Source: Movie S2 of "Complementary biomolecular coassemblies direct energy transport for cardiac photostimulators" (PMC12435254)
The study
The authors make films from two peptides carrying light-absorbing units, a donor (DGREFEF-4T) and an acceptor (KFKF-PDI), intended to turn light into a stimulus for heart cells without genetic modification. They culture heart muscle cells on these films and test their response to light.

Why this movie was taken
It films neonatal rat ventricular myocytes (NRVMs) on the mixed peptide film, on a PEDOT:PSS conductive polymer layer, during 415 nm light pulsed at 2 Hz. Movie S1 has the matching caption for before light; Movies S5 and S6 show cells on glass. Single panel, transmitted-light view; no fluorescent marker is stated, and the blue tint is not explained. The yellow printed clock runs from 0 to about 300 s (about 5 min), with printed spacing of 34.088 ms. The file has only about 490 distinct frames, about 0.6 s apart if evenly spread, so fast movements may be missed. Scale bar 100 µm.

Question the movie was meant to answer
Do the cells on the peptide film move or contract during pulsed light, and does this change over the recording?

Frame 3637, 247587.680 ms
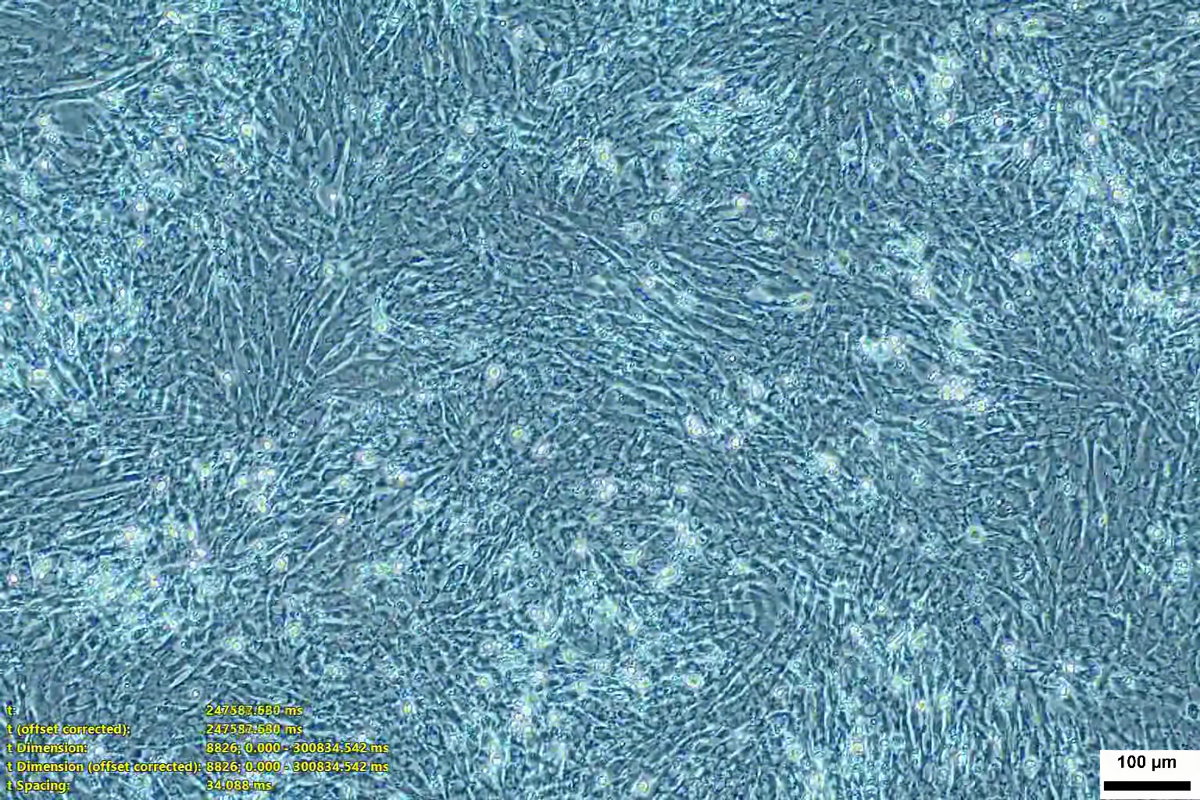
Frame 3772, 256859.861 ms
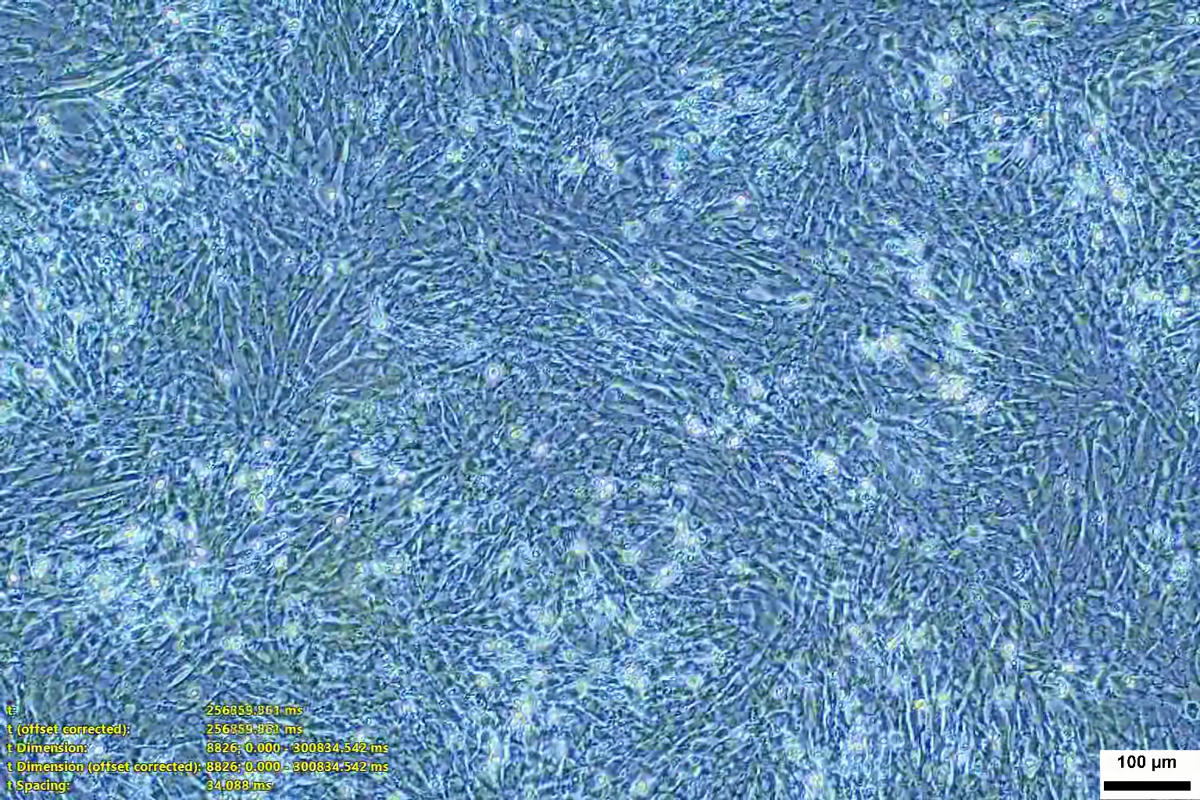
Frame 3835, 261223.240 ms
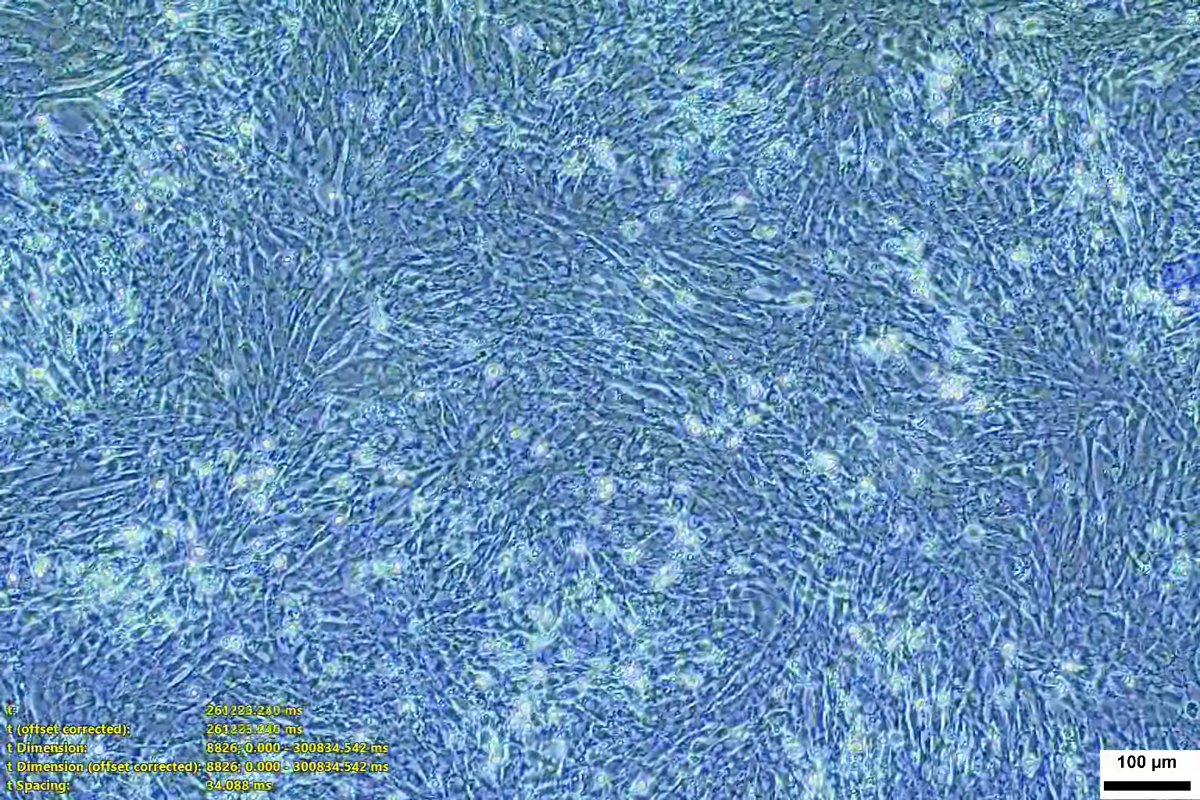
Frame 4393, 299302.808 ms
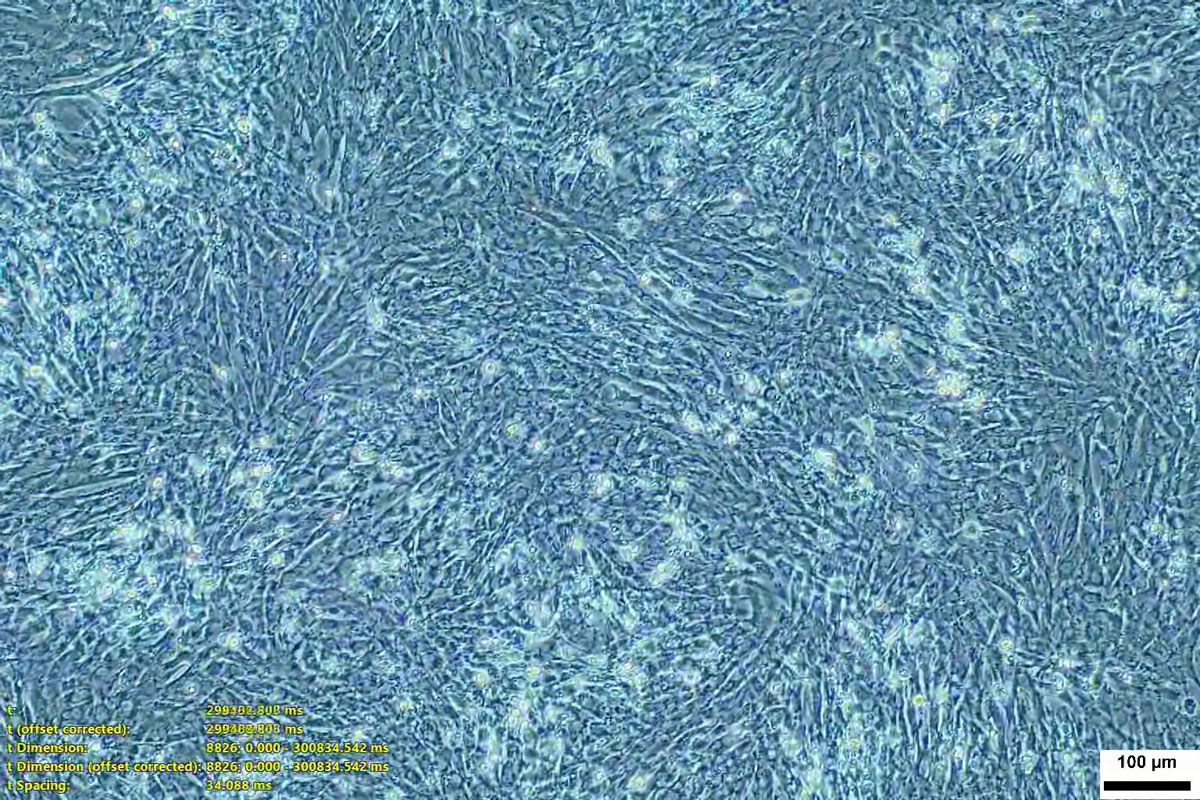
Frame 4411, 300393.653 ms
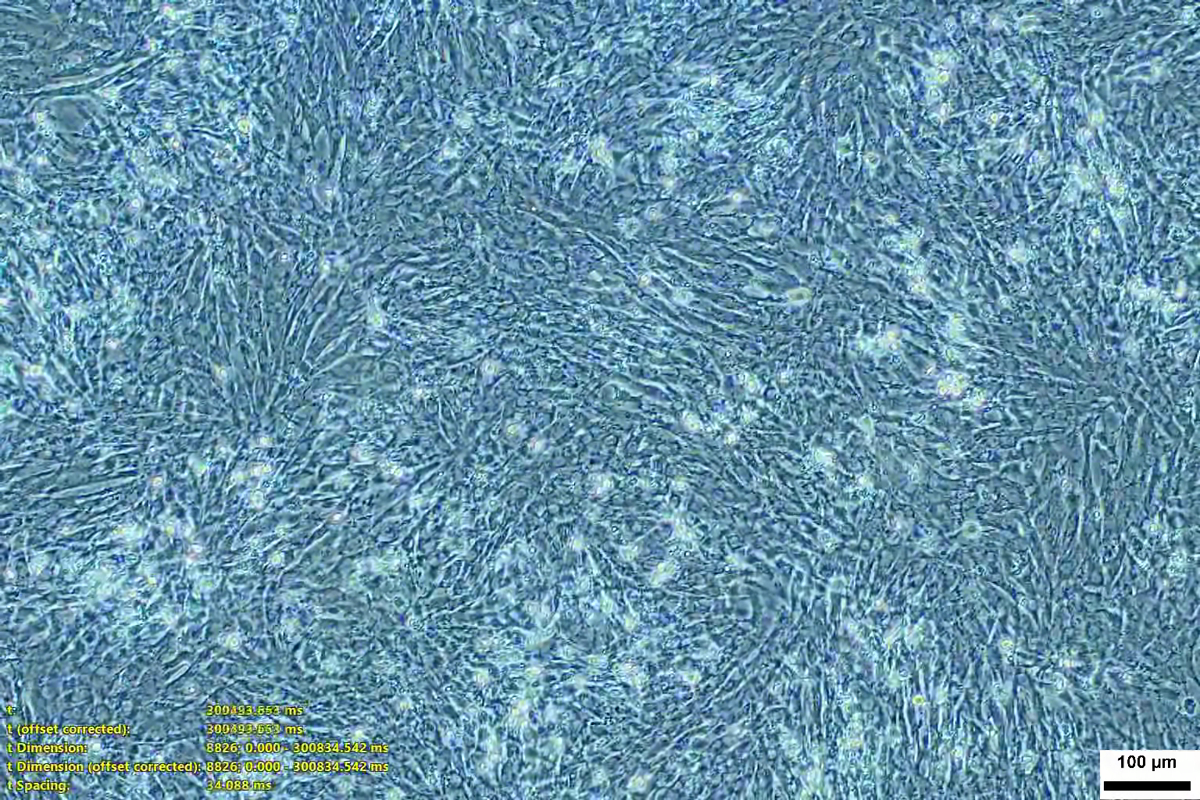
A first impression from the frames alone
The late slow waves look time-reversed, which suggests the beat sped up from about 1.35 to about 1.7 per second. My notes put full displacement near 265, 273 and 281.5 s and near-rest at about 268 and 276 s. Each wave therefore climbs for about 5 s and falls for about 3 s. Cardiomyocyte twitches generally shorten faster than they relax. If these waves are a fast beat sampled at 1.83 views per second, a rate just above sampling (about 1.96) would replay the twitch forwards, with a quick rise and slow fall. A rate just below it (about 1.71) would replay it backwards, with a slow rise and quick fall, and this is the order the timings suggest. By continuity the earlier plateau would then be near 1.35 per second, not 2.3, and the late phase would be an acceleration with no real pause. My earlier notes left these options open. The limits are coarse sampling, only two or three waves, and a possibly changing rate.

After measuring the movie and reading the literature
Slow heart-cell waves are a viewing-rate illusion
In one movie of a heart-cell sheet under flashing light, the slow late waves are a fast beat seen too rarely, and the order of movement across the sheet inverts near 257 s, so the beat probably crossed the viewing rate of 1.83 per second and did not simply rise from 1.35 to 1.7.

The direction of the rate change is not settled, and the test that would settle it, full-rate frames, could not be run. What follows concerns one movie and one event.

Heart cells here are still for about 95 s under pulsed light, then beat as a sheet. The views are 545.42 ms apart, so any rhythm above 0.92 per second is shown at a false, slower rate. The 2 Hz light itself appears as a blue tint every sixth second.

The first reader saw late waves that climb slowly and fall quickly and read them as twitches played backwards. The shape is present in 2 of 3 waves; the third has the opposite shape.

Parts of the sheet move slightly before others. The order is the same in 13 of 15 windows between 100 and 250 s, and inverted in 5 of 5 overlapping windows after 259 s; the late lag map mirrors the earlier one (r = -0.89, 503 tiles). The inversion comes as the apparent rhythm slows almost to a stop. That is what a beat crossing the viewing rate would do. A rise from 1.35 to 1.7 per second stays below 1.83 and should show no inversion. So the claim as written fails, unless the beat's starting site happened to move at that moment, which I cannot exclude.

Two histories remain. The beat slowed from about 2.3 to 1.7 per second, with late waves backwards; or it sped up from about 1.35 to 1.95, with late waves forwards. Each keeps half of the reader's idea. The late slow rise favours slowing, since isolated contractions on glass shorten fast and relax slowly, but the plateau is nearly symmetric, so no clean reversal of shape was found. Lag size favours speeding up, except in the three earliest windows. A single skipped source frame gives a phase jump of +0.09 to +0.10 cycle, against -0.08 predicted for slowing and +0.044 for speeding up, with a null sd of 0.08-0.12. I lean towards speeding up, weakly.

The reversal appears in 0 of 5 other movies, most of which cannot test it. The paper reports a changed contraction frequency within 5 min and no immediate 1:1 pacing; Figs 5, 6 and S26 give no rate for this movie. Aliasing of beating hearts is known (PMC7720908). The slow waves are an artefact; the rate change behind them is inferred and its cause is untested.

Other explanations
1. Original claim, 1.35 to about 1.71/s. For: quick fall in 2 of 3 late waves. Against: order of motion inverts. Survives only together with rival 2. About 0.04.

2. The beat's starting site moved, so the contraction wave really reversed direction with no crossing of the viewing rate. For: it inverts lags, and twitch shape does not clearly reverse. Against: must coincide with the near-zero apparent frequency. No test here excludes it; it needs full-rate frames. About 0.09, including rival 1.

3. Real contractions lasting seconds. Against: wave width stretches continuously with the apparent period, and order inverts. About 0.02.

4. Drift, focus or compression. For: heavy compression and 29 px of drift. Against: the same pipeline shows no beating before 95 s or in S1, and template projection shows the same late waves. About 0.01.

5. Light-pulse artefact. Against: LED recurrence is 6.0 s throughout, not 8-9 s. About 0.01.

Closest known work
Nearest known result for the artefact: PMC7720908 (opened, passages). It shows that strobed imaging of a beating zebrafish heart is aliased and that the apparent motion cannot be trusted. Same artefact class; differs in organism and in offering a remedy. Left as new: only this instance, one apparent crossing in one movie.
PMC12435254 (source; opened): same experiment, reports changed contraction frequency; no time course for this movie found.
PMC13614055 (opened, passages): related peptide material with NRVMs, 415 nm at 2 Hz, beat frequency before and after light and no 1:1 following; no within-recording crossing in the passages read.
PMC3984432 (search abstract only): video analysis of cardiomyocyte beating.

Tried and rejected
Decisive test not possible: full-rate frames of this movie were not available; only every eighth file frame is decoded. Tracking against one fixed reference failed from drift. Clock reading by template matching was unreliable, replaced by eye. Skewness of steps was uninformative in the plateau (-0.04 to 0.22), +0.47 at 245-257 s and -0.22 at 257-286 s. The first lag comparison let harmonics in; it was repeated with harmonics fitted. The skipped-frame test was underpowered. My first draft preferred slowing (A); checks moved me towards B.

